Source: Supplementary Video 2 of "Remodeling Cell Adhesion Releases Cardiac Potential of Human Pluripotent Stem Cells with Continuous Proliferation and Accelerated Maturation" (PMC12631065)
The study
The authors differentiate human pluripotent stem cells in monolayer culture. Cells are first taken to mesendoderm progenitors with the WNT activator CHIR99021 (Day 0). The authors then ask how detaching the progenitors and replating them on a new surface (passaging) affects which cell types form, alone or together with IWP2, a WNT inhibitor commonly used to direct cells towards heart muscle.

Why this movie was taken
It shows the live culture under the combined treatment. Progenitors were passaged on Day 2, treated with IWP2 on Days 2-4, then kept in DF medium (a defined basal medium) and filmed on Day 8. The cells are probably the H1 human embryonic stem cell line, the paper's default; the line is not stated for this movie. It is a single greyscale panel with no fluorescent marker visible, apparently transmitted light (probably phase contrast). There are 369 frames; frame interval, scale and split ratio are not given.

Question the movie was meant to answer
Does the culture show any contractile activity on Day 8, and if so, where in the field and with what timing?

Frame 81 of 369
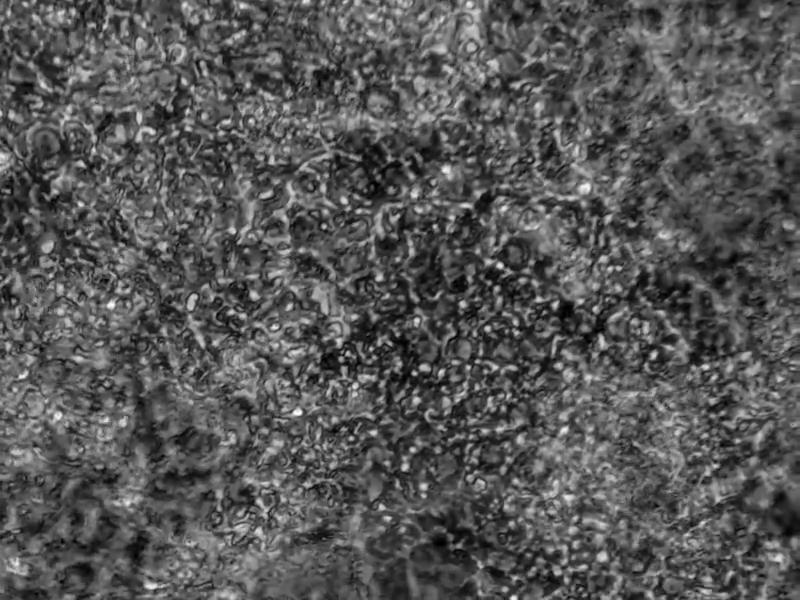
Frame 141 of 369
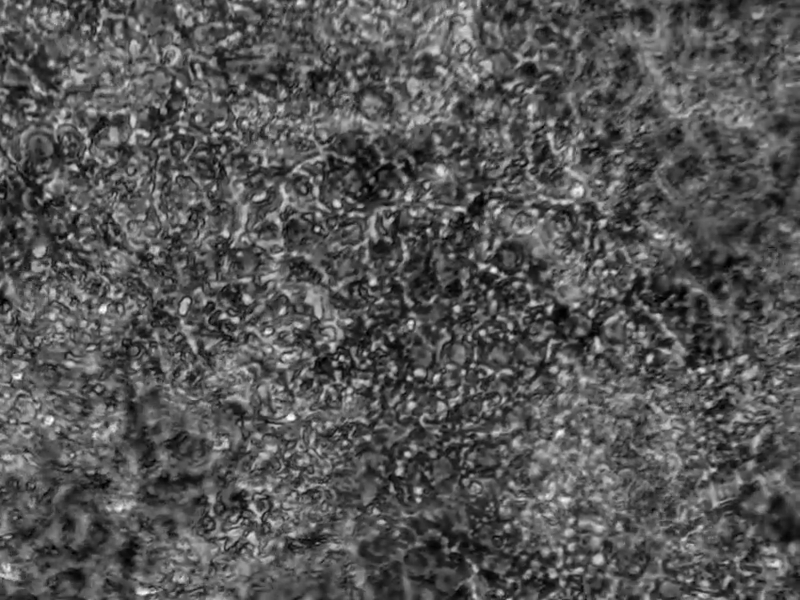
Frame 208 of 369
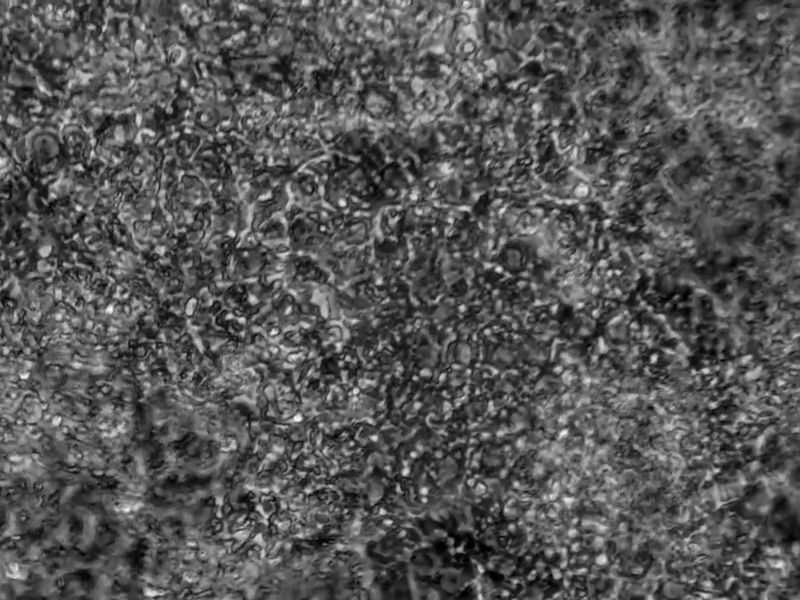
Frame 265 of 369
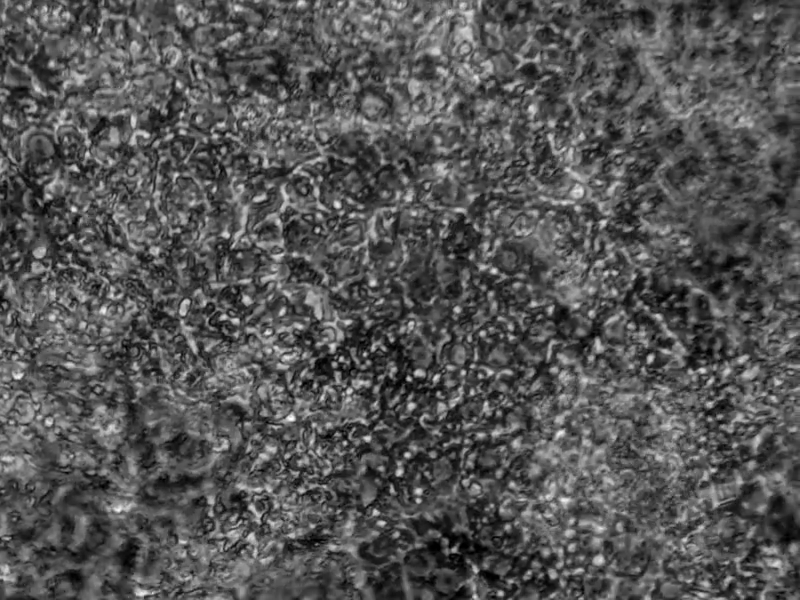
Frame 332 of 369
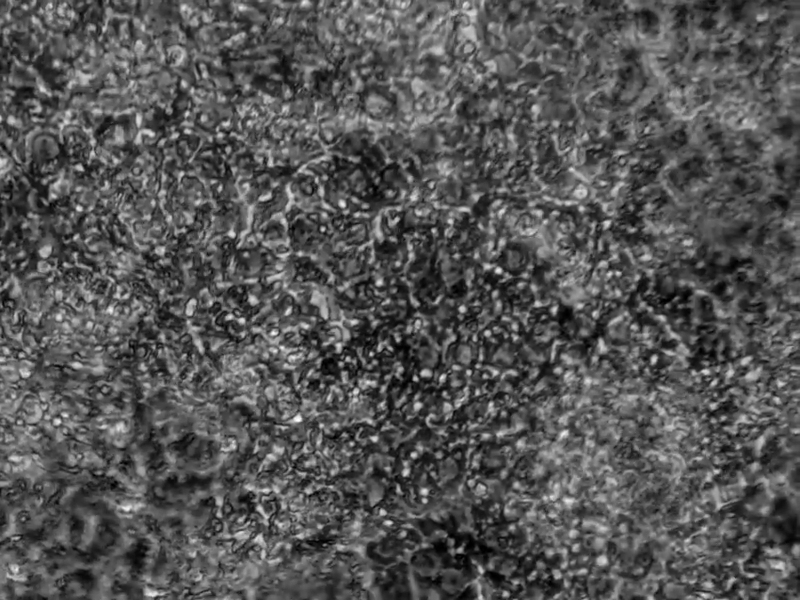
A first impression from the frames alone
Beats come in Wenckebach-like groups: intervals shorten, then one long interval resets the series. Seen: pulls peak near 26, 43, 59, 75, 90, 105, 119, 134, then 152, 169, 184, 200, 215, 229, 244, 259, then 277 onward. Within a group the interval falls from about 16-17 to 14.5 frames. An interval of about 17-19 frames follows 26, 134 and 259. Arithmetic: reset to reset is about 108 frames with 7 intervals, then about 125 with 8. A hidden source completing one extra cycle per group would have a period of about 13.5 or 13.9 frames, nearly the same in both groups and just below the shortest intervals. Established: shortening intervals ended by a pause shorter than two cycles are the classic signature of Wenckebach conduction or exit block. Inference: a steady faster source may be driving the sheet through a weak junction that loses one impulse per group. A slower source completing one fewer cycle fits as well (about 18 frames in both groups, close to the pause itself), as would an escape beat, so the arithmetic cannot choose between them. The fit is post hoc and rests on two complete groups.

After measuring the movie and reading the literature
Heart-cell sheet beats in repeating, accelerating groups
In one film of stem-cell-derived heart muscle, beats came in groups: after each of three long gaps they drew closer together, and in the two groups filmed whole the right side also led the left by more with each beat until the next gap reset it.

First, what is missing. No second source, blocked impulse or hidden clock was seen. The decisive test, voltage or calcium mapping over a wider field for minutes, cannot be run on this movie, and the substitute I could run failed: steady clocks fitted to sideways motion in groups 1 and 2 predicted group 3 worse than no clock.

What is seen is clear. The sheet contracts 24 times with three pauses. The frames are not an even clock: at two places in every ten the tissue jumps more than twice as far as on neighbouring steps, and Movie 1 has the same defect. The simplest reading is two camera frames lost in twelve. Restoring them removes most jitter and leaves a pause of 21.6-22.3 units, then about 19.6, 18.7, 18.2, 17.7 and a plateau near 17.5. Two of three groups follow this closely; the unfinished third is irregular at its start. The pauses are long still diastoles, not cuts, and appear before correction too.

In two of three groups something spatial also changes. The sideways swing grows with each beat to 10 px just before the pause. Local strain, which ignores whole-field shift, shows the right side leading the upper left by more each beat and resetting at the pause (rho about -0.9 in groups 1 and 2; 0 of 3,000 permutations). It continues across nine plateau beats. Same-side comparisons show no consistent trend, and the third group shows no trend.

A beat-by-beat drift released by a pause fits phase slipping between weakly coupled regions, of which Wenckebach block is one form. I put that family at 0.55 and strict Wenckebach at about half of it. A single pacemaker that resets and warms up is a serious rival: in groups 1 and 2 the pause lies nearly on the same decay as the following intervals. It does not by itself explain the drift, unless its exit site shifts. Mechanical order need not follow electrical order in such sheets, so lag is not proof of conduction delay.

Movie 1, without IWP2, shows no groups (0 of 1). One field each says nothing about IWP2.

The paper reports beating and single potentials, no rhythm. The nearest opened work forces stem-cell spheroids with light pulses and finds N:M entrainment. Left as new is one spontaneous example in an unpaced sheet, with drifting activation order. Group beating itself has been known since 1873 (abstract).

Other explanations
1. One pacemaker that resets, then warms up (about 0.3). FOR: in g1 and g2 the pause and following intervals lie near one geometric decay (ratio 0.51, 0.54; rms 0.05, 0.10); later intervals extrapolate to pauses of 21.3 and 21.2 against 21.6 and 21.9 observed. AGAINST: does not itself explain growing lag on the plateau; fit fails in g3 (rms 0.41). A warm-up with shifting exit site would fit both.
2. Re-entry or drifting wave source (about 0.1). FOR: pull direction rotates. AGAINST: no circulating strain seen; not tested with voltage.
3. Slower hidden source (21.8 and 21.3) or escape beat from a slower focus. Not excluded; counted within the two-region reading.
4. Playback artefact (<0.03). Frame loss is real, but pauses and shortening remain before correction, and Movie 1 with the same loss has no groups.
5. Stage motion (<0.02): local areal strain of several percent recurs with each beat.

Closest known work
Nearest opened: PMC12900431 (passages). hiPSC-CM spheroids driven by periodic optogenetic stimuli show N:M entrainment and phase resetting, applied to parasystole. Same: phase-slip dynamics in human stem-cell heart muscle. Differs: imposed stimulus, spheroid; left as new: spontaneous ordered groups in an unpaced sheet with activation order drifting within a group.
PMC4452796 (passages): rat monolayers with unstable rate, pauses >3 s and several activation sites; no ordered shortening in passages read.
PMC7511828 (passages): in hiPSC-CM sheets motion direction depends on stimulated site, but mechanical order need not follow electrical order, which also warns against reading strain lag as conduction.
PMC8178324 (passages): variability of beat intervals in hES clusters; no groups in passages read.
PMC11604727 (abstract only): Luciani described group beating in frog heart in 1873, later called Wenckebach periodicity.
PMC9541716 (abstract only): beat variability in murine cultures.
Ten searches, open literature only, found no spontaneous Wenckebach-type groups in hPSC-CM monolayers.

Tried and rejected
Range-limited tracker saturated at 30 px; replaced. First lag measure compared different strain components in the two regions; replaced by same-component template matching with permutations and same-side controls, which kept the result in g1 and g2 and again failed in g3. Search for a steady second clock did not generalise. A model letting beat shape change with position in group fits g1-g2 better (0.898) but predicts g3 poorly (0.155). Beat 4 is an outlier in upper-left timing. Checks produced no result.

